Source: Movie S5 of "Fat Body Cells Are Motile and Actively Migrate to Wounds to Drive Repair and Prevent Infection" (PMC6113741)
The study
The authors use a laser to make small wounds in the epithelium of living Drosophila pupae (16-18 h after puparium formation), usually in the ventral thorax, and film the fat body cells (FBCs), large cells equivalent to vertebrate adipocytes that lie in the hemolymph below.

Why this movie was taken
To follow an actin regulatory protein in FBCs of a wounded pupa. c564-Gal4 drives GFP-tagged Fascin in FBCs (green). Ubq>RFP-tubulin (red) is used to label the epithelium, but is not specific to it: FBCs, hemocytes (macrophages) and most other tissues also express some. Three views of the same recording: left, short Z projection restricted to the epithelial layer; middle, deeper Z projection; right, Z plane (side) view. Confocal imaging; one frame per minute, inferred from the clock and frame count. The printed clock (h:min:s) runs from 00:03:00 to 02:18:00. Scale bar 20 µm.

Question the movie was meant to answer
How do FBCs behave over time in a wounded pupa, and where and when is Fascin seen in them?

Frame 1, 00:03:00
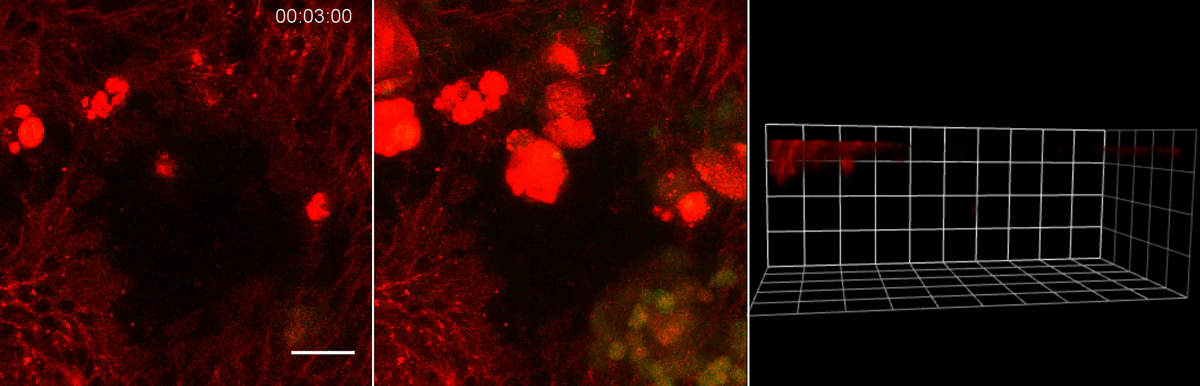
The skin of this pupa is a single epithelial sheet over open hemolymph, and a laser has just breached it. Neighbouring epithelial cells must close such a hole, while hemocytes clear debris. Beneath lie fat body cells, large adipocyte equivalents. In pupae of this age they have generally separated from the larval fat body and sit singly in the hemolymph. Fascin cross-links actin filaments into tight bundles, so tagged Fascin in FBCs can show whether and where they build such structures, if they come to the wound.

At 3 min the wound is open: RFP-tubulin is missing from a gap roughly 50-60 µm across, while surrounding epithelial cells keep fine, branching microtubule arrays. Compact, tubulin-rich cells, some lobed, already lie at and just beneath the margin. Most are probably hemocytes, perhaps carrying engulfed material, although tubulin alone cannot identify them.

One large cell near the wound margin in the deeper projection is packed with rounded inclusions, as expected for an FBC. Much of its weak GFP-channel signal comes from those bodies, about 5-6 µm wide, which also shine in the tubulin channel, so part of it is probably autofluorescence from storage granules rather than Fascin. No cortical band or protrusion is clear. No FBC fills the gap yet, and the side view shows little below the epithelium, so this is an early, unplugged wound.

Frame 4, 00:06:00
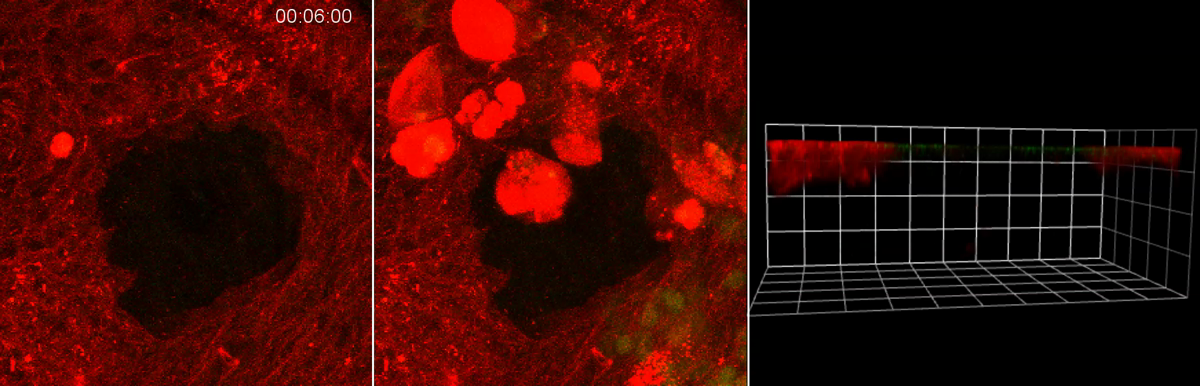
The wound is still open and unplugged at 6 min. Epithelial cells now show microtubules up to a sharp, irregular margin, but the gap is still about 60 µm across, so the sheet has not measurably advanced. The clearer margin probably reflects tissue coming back into focus rather than microtubule regrowth.

Beneath this fairly stationary sheet, several tubulin-rich cells and a lobed cluster shift a few micrometres toward the hole, and another enters nearby. Their similar direction could mean recruitment, but also drift with hemolymph or tissue recoil. The vacuolated cell under the margin becomes rounder and bulges further beneath the opening. At over 20 µm it is large for a typical hemocyte, so my earlier "probably hemocytes" is less secure for the biggest cells.

The Fascin-expressing FBC becomes less visible, probably moving deeper or out of the field, with Fascin still diffuse. A faint line of signal spans the gap in side view, but no cell body lies below it; cuticle autofluorescence or background could explain it.

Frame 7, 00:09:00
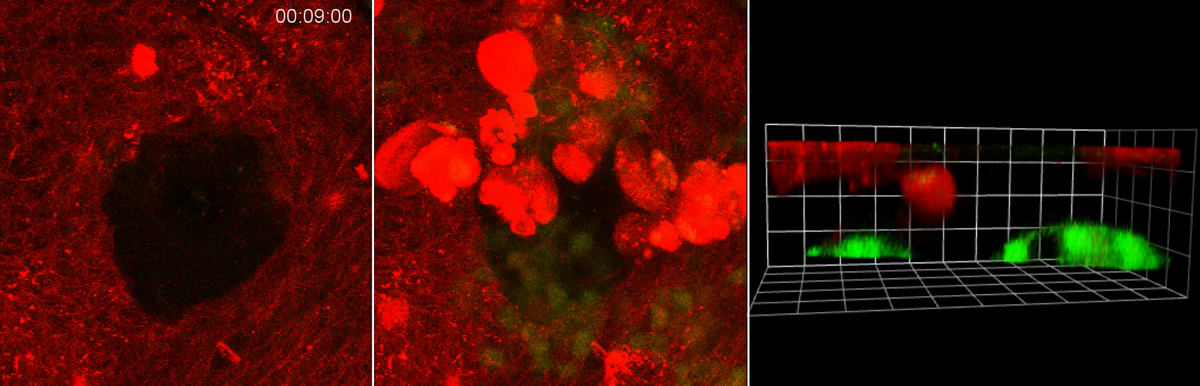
Fat body cells are now rising toward the wound from deeper hemolymph. In side view, GFP-Fascin first appears faintly at the floor of the imaged volume at 7 min, grows into a mound by 8, and is joined by a second mass at 9. In the deeper projection, two vacuolated bodies come into range on opposite sides of the gap, one of them partly beneath it. Their rounded granules, about 5 µm wide, are brighter than the cytoplasm around them, so the patchy look reflects inclusions more than local Fascin. The growing signal probably reflects cells entering range rather than new Fascin, and no cortical band or protrusion is resolved. Active migration or hemolymph flow could each lift them. They remain well below the epithelium, so the wound is still unplugged.

Tubulin-rich cells gather from opposite sides, those on one flank moving by about a cell width. This convergence favours recruitment over the simple drift I considered earlier, and one rounded cell now hangs beneath the margin in side view.

The gap narrows by roughly a tenth as opposing margins approach, suggesting that the epithelium has begun to close.

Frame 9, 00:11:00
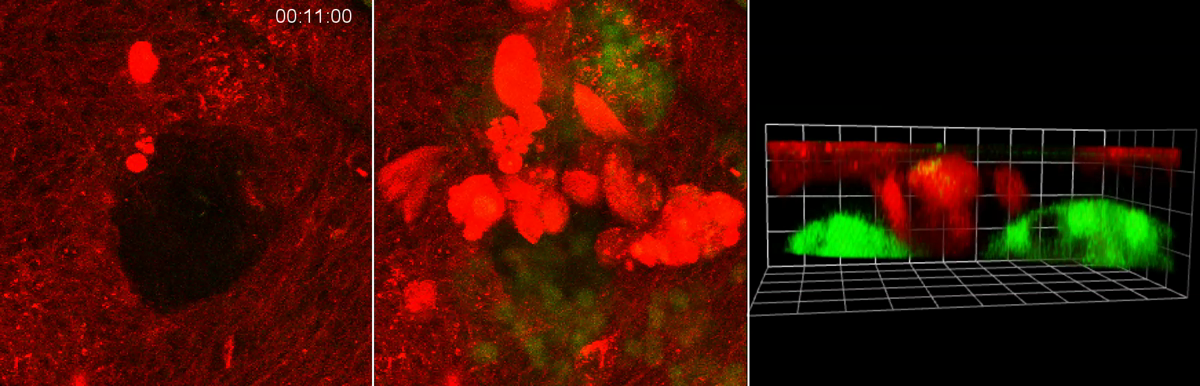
Fat body cells keep rising beneath the wound but have not reached it. In side view, one Fascin-positive mound roughly doubles in height between 9 and 10 min and then slows, while the other grows steadily into a dome. Such uneven, cell-by-cell ascent fits bulk flow less easily than self-propulsion, though it does not exclude flow. The cell bodies carry GFP throughout, with no cortical enrichment or protrusions resolved. Most rounded inclusions are brighter than the cytoplasm around them and others are dark, so storage granules, perhaps autofluorescent, and lipid droplets are both probable.

Tubulin-rich cells arrive first: they now crowd the space between the fat body cells and the epithelium, and small rounded bodies reach the epithelial plane at the wound edge. One lobed cell advances about 8 µm, and a neighbour becomes spindle-shaped, suggesting active migration by hemocytes, although identity remains uncertain.

The gap loses nearly another fifth of its width, from about 54 to 44 µm. On one flank a dim tubulin-positive layer fills in inside the original sharp margin, so epithelial advance explains only part of this.

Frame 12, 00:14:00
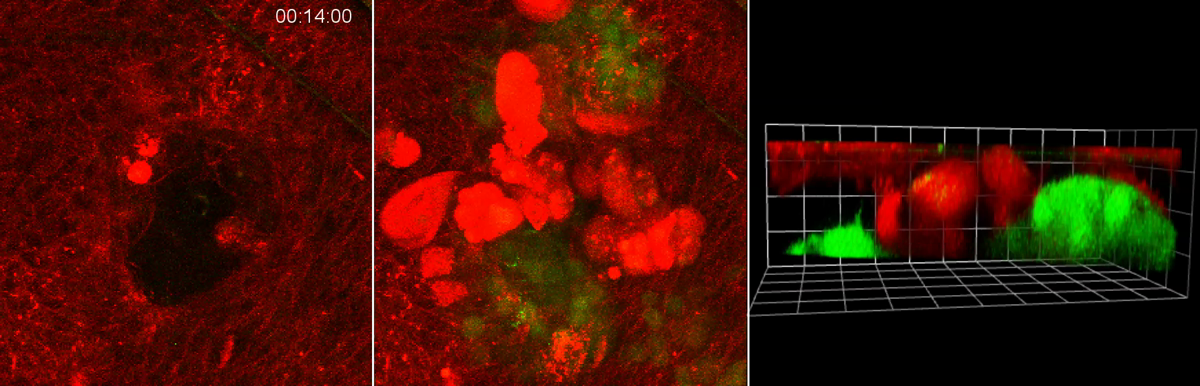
The wound is now being roofed over from its edges while the fat body cells below behave differently from one another. In side view, one FBC climbs until 13 min and then pauses, its dome spanning most of the depth below the epithelium, though a gap still separates them. The other sinks back by 12 min, then raises a narrow peak at 13 that persists at 14. Opposite vertical movements argue against uniform hemolymph flow lifting both, although local flow remains possible.

Small, bright Fascin specks appear over the FBC beneath the wound at 13 min and change position by 14. These are the first hints of focal Fascin there, perhaps actin bundles in surface protrusions. A Fascin-rich fan also lies beside the other FBC from 12 min, along the edge of a large tubulin-rich cell, so not all focal Fascin need belong to FBCs.

Probable hemocytes continue converging: the lobed cluster moves roughly 10 µm inward, and a speckled cell enters the gap at epithelial level. The opening falls from about 44 to 34 µm across, mainly because a dim layer with thin, bent microtubule bundles spreads in from the margin. Flattened hemocytes or epithelial lamellae could form it.

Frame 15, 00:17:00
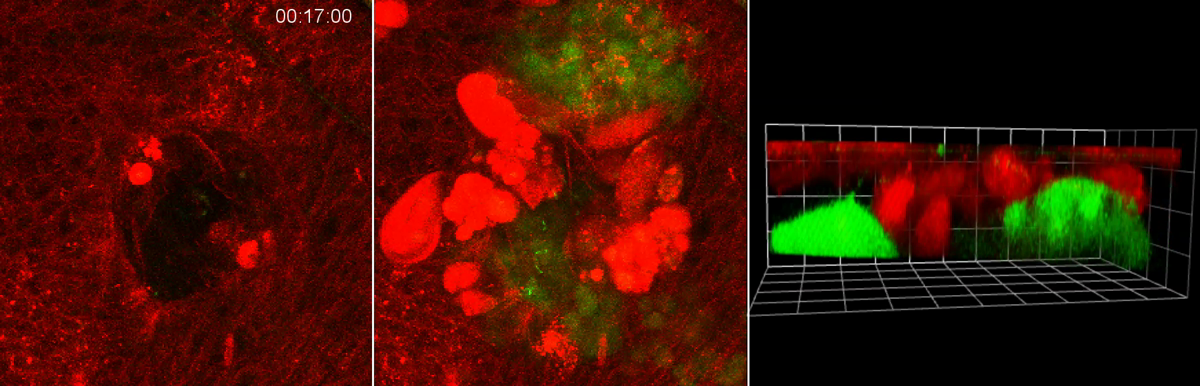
The two fat body cells in side view have now swapped roles. The one that had sunk rebounds within a minute at 15 min, its narrow peak growing into a broad Fascin-filled dome that keeps widening to 17 with its tip still pointing at the epithelium. The taller cell stops rising, drops slightly and shifts sideways toward its neighbour. Such independent, stop-and-go behaviour favours self-driven movement, though local flow could contribute; FBCs elsewhere in pupae of this age alternate between slow and fast swimming [PMC12148041]. Neither reaches the hole.

Beneath the gap, the Fascin specks become short bright rods that change position and orientation each minute. They strengthen the hint of focal Fascin, probably transient actin bundles at the FBC surface, while Fascin elsewhere stays diffuse.

The roofing layer keeps advancing: curved microtubule bundles line it, and the remaining opening loses about a quarter of its width, reaching roughly 25 µm. Probable hemocytes are less uniformly recruited than I suggested: one rounded cell leaves the field away from the wound and an elongated one swings its outer end sideways, while another compacts at the epithelial margin. No FBC plugs the wound yet.

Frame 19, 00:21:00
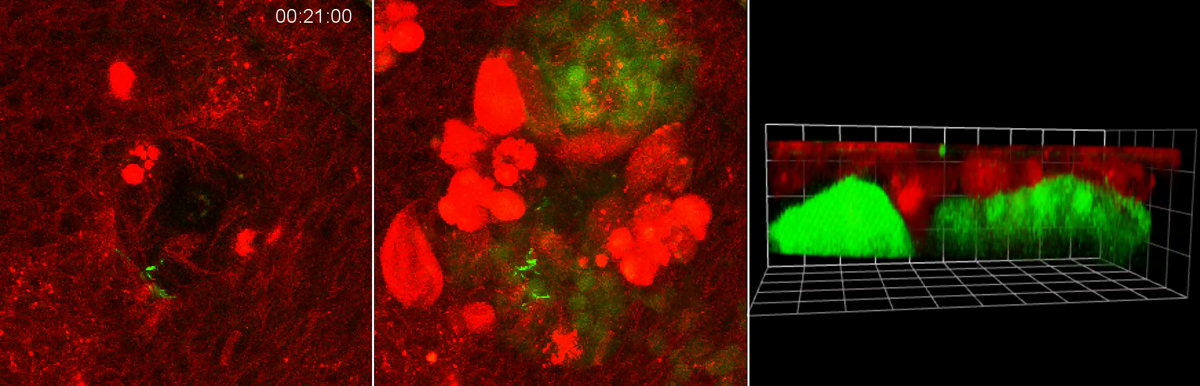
Fat body cells now appear to be making their first contact with the wound edge through small Fascin-rich structures, ahead of their cell bodies. The rods seen earlier beneath the gap reach the epithelial plane at one margin. A few specks there at 18-19 min become a short rod at 20 and a cluster of bright, bent rods at 21. Their persistence and brightening suggest actin bundles in FBC protrusions gripping or probing the margin, although c564 can also be active in hemocytes, so their owner is not certain.

In side view, one FBC climbs almost every minute into a tall, steep dome, while the other holds its height and spreads sideways toward it. Both remain below the epithelium.

The opening shrinks to about 20 µm, mostly on the flank with the rods, where tubulin-positive strands and patches join the filament-bearing layer that already covers the other sides. Cells rising from below or thin epithelial extensions could explain this better than advance of the textured sheet, whose margin stays far outside. Probable hemocytes rearrange rather than converge: a speckled cell withdraws from beneath the gap, and a clump separates into distinct cells.

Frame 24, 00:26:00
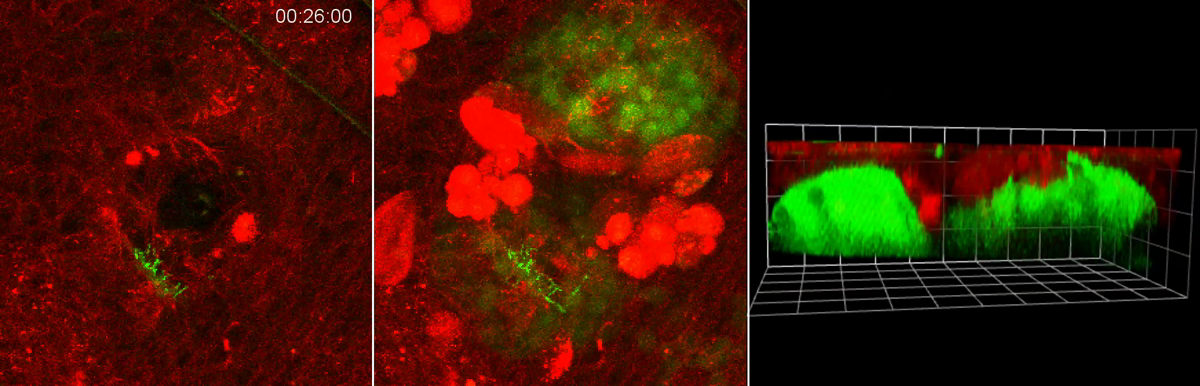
A fat body cell is now establishing a foothold on the epithelium beside the wound. The Fascin rods at the margin persist through every minute and multiply from a small cluster into a branching array along that flank. Individual rods still rearrange, suggesting continued remodelling of actin bundles within a lasting contact zone. A broad, dim, vacuolated Fascin-positive body surrounds the array in the deeper projection, making FBC ownership more likely than hemocyte ownership.

In side view, the lower FBC sends up a narrow peak at 22 min that reaches about epithelial level and remains; a second, lower peak forms nearby by 26. These may be the same protrusions seen edge-on. The other FBC broadens and climbs a little further. Protrusion and attachment could let the cell pull its body toward the hole, but traction is not shown.

The opening hardly changes now, leaving a dark disc about 18 µm wide inside the filament-bearing layer. It surrounds a small fixed arc of signal visible since about 9 min, before any FBC arrived; this is probably scarred cuticle, and the scar may contribute to the dark disc. Probable hemocytes on one flank pack together as a large oval cell turns and moves inward, while another leaves the imaged depth.

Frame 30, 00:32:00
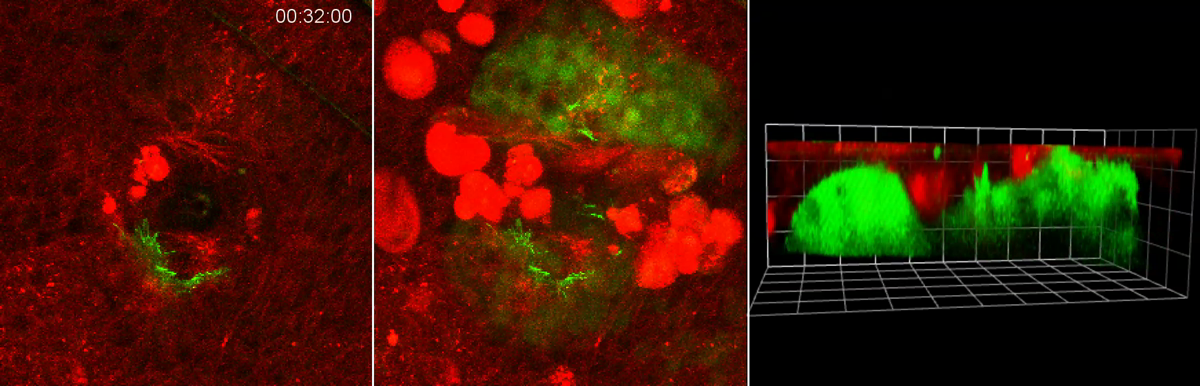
The first fat body cell is extending its foothold around the wound, and a second now appears to be making similar structures. Fascin rods that had been confined to one flank turn the corner of the margin at 28-29 min and by 30 form a lasting arc, where shorter rods give way to longer, more continuous bundles with spikes fanning outward. This suggests that actin-rich protrusions are spreading along the epithelial edge, which could anchor the cell, though adhesion is inferred.

Across the gap, the other vacuolated FBC gains bright Fascin rods from 28 min on its wound-facing side, and separate rods lie deeper between the two cells by 29. Its diffuse Fascin elsewhere argues for local actin bundling. In side view, a new narrow spike rises from 29 and persists, while the tall dome narrows without climbing.

The wound remains unplugged and barely narrows. The probable hemocyte cluster moves inward as a clump by 28, then loosens into separate bodies; small ones reach the epithelial margin.

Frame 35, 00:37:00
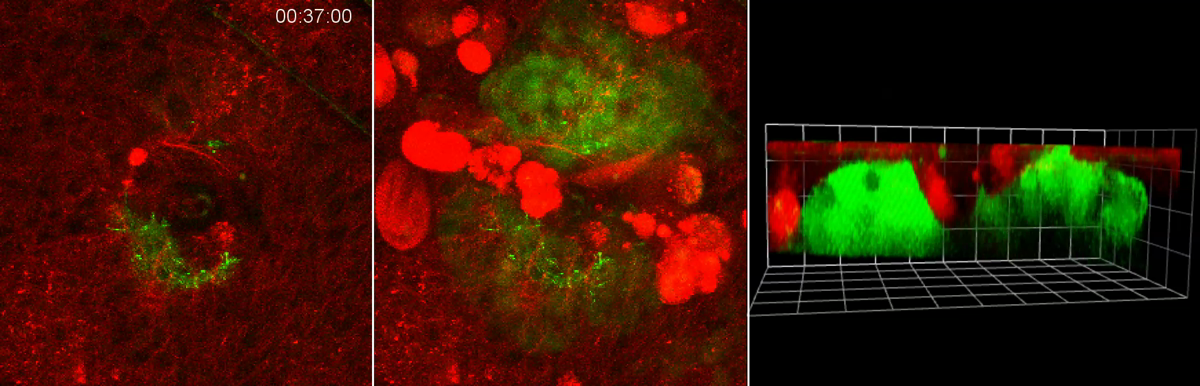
The first fat body cell now appears to be spreading part of its body into the epithelial plane, turning a line of protrusions into a broad contact. Between 33 and 36 min its Fascin bundles form a comb of spikes along the wound margin. By 37 the long rods have largely given way to short rods and specks scattered through a wider crescent, with diffuse Fascin filling the spaces between. This probably reflects actin bundles being remodelled as a thin lamella spreads behind them, although traction remains unproven.

The contact lies almost entirely within the outline of the original hole, and its Fascin-positive area grows from about 290 to 490 µm² in five minutes, so the cell is starting to fill the wound from one side. The centre stays uncovered.

The second FBC makes a small Fascin focus at the opposite margin at 36 min, still present at 37: possibly its first contact at epithelial level. In side view, the tall dome broadens and flattens just beneath the epithelium, while the spike that I called persistent shrinks and is lost by 37.

Probable hemocytes move inward beneath the gap until 34, then mostly hold position; one becomes ragged and lacy, perhaps spreading or fragmenting.

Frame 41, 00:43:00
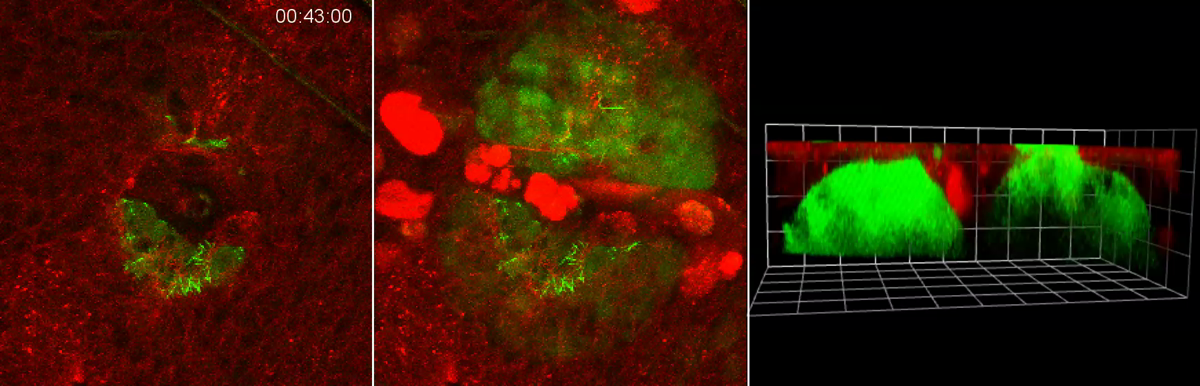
The first fat body cell is now plugging one side of the hole, while the second establishes its own foothold across the wound. The first cell's Fascin rods rearrange every minute along a crescent. By 43 min, diffuse Fascin fills that crescent to a sharper border, with coarse bundles concentrated toward its outer side, away from the hole's centre. The contact has grown to about 800 µm², nearly all within the original wound outline. This fits a spreading lamella whose actin bundles keep turning over at its rim. In side view, the narrow apex widens into a flat-topped plateau that occupies the full thickness of the epithelial band and ends level with its outer face, so the cell body stands in the breach rather than merely beneath it.

The second cell's focus is weak at 38-39 min, then forms rods from 40 that thicken into bundles parallel to the margin, so my "first contact" at 36 was probably tentative. Tubulin strands converge there by 43; either cell type could own them.

Several probable hemocytes move outward or leave the imaged depth, while the lacy one resolves into rounded bodies. The dark centre of the wound stays uncovered.

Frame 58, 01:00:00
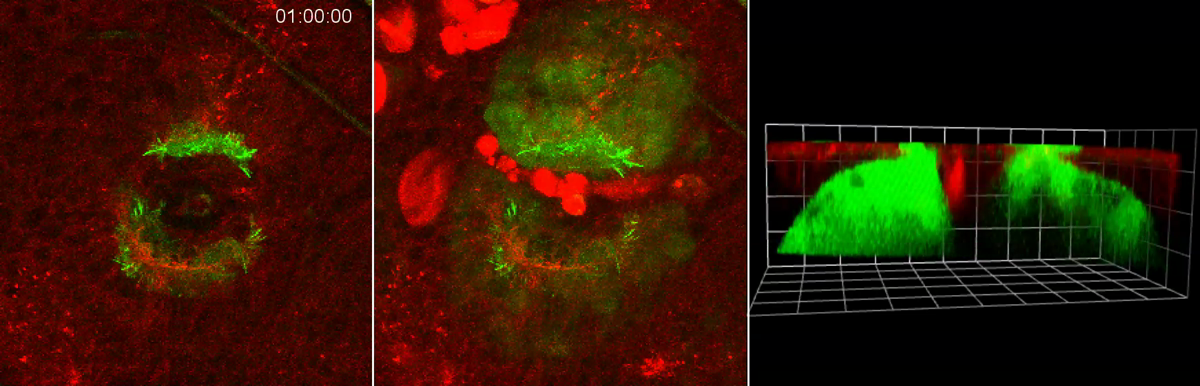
Both fat body cells now stand in the breach, gripping opposite sides of the wound. The second cell's few rods become a dense bundle by 46 min, bristle with spikes by 49, then lengthen and branch at both ends into an arc by 60. In side view, the tall dome, probably this cell, rises to a narrow apex at epithelial level by about 49 min and keeps it, so its body now follows its protrusions.

The first cell's contact holds near 1,100 µm² but changes shape. By 60 min its plateau flares in side view: a thin flange extends outward past the neck, and the epithelium wedges into the notch beneath it. The lamella has therefore probably begun to overlap the outer, cuticle-facing side of the sheet, like the head of a rivet, though axial blur limits certainty. Fascin spikes fan outward until about 54 min, then thin along the middle of the crescent and persist mainly at its two ends. Tubulin gathers into a band inside the crescent, belonging either to the FBC or to the epithelial edge.

Probable hemocytes between the two cells string out into a chain, perhaps squeezed there; others drift outward. The centre and the space between the cells remain unfilled.

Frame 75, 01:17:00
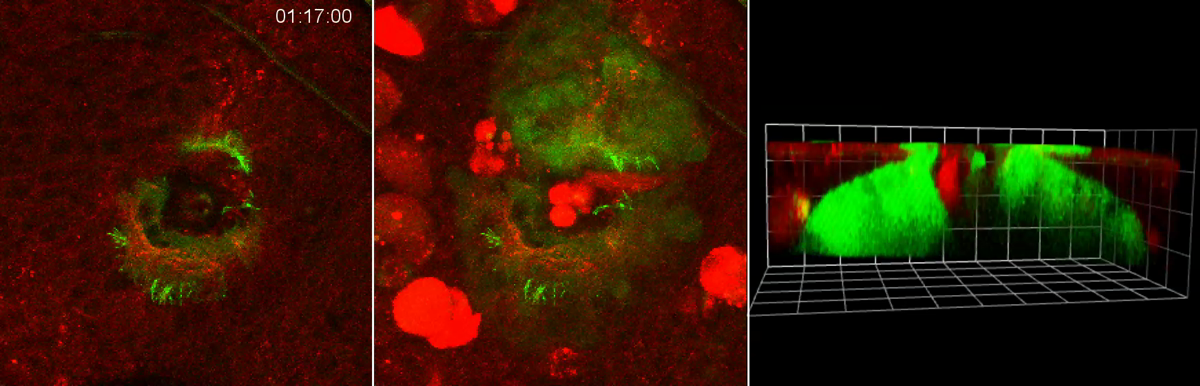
The first fat body cell is enlarging the flange that clamps the wound edge, while the second gives up part of its foothold. In side view, the first cell's flange now reaches well beyond its neck, with epithelium sandwiched between it and the shoulder of the cell body, so the overlap lies on the outer face of the sheet rather than beneath it. From about 66 min, separate outward-pointing Fascin spikes regrow along its outer rim, including its middle, so the shift of bundling to the crescent's ends that I described was temporary. The spikes probably mark the protruding edge of this flange, with the broadening tubulin band behind it. One end also advances along the margin: spikes appear there from 67 min, then diffuse Fascin fills in by 77 as they fade.

On that same flank the second cell's Fascin arc retracts, leaving a shorter cluster curving around the opposite side. This could be local detachment or unbundling beneath a contact that remains, since its apex still reaches the epithelium in side view.

The probable hemocyte chain breaks into two clumps, one still under the hole. The gap narrows modestly, mainly from the first cell's side, but its centre stays open.

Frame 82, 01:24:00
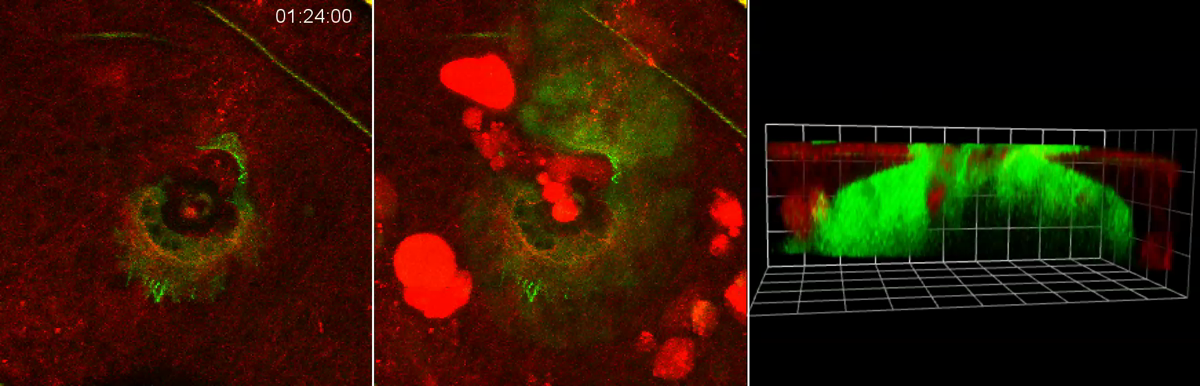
The two fat body cells now meet along one side of the hole. At epithelial level the second cell's remaining bundle thins into a hook that follows the margin and, by 82-84 min, runs continuously into the first cell's advancing end; the deeper bodies touch there too, while a space persists on the other side. In side view, the dark space between their domes fills with Fascin from about 79 min and is nearly bridged just under the epithelium by 84, although overlap along the line of sight exaggerates how complete this is. The tubulin-rich column between them shortens.

The first cell's outer Fascin spikes flare at 79 min, fade by 81 and regrow by 84 mainly as one cluster, so its rim probably protrudes in bursts. Its wound-facing side gains a thin, continuous Fascin-rich line beside the tubulin band. By 84, diffuse Fascin with dark rounded inclusions lies inside that band, suggesting that inclusion-filled cytoplasm is moving into the gap.

A large probable hemocyte moves in quickly until about 80 min, then slows beside the second cell. The two smaller clumps string back together, and tubulin-rich material occupies one side of the gap. The centre still looks open.

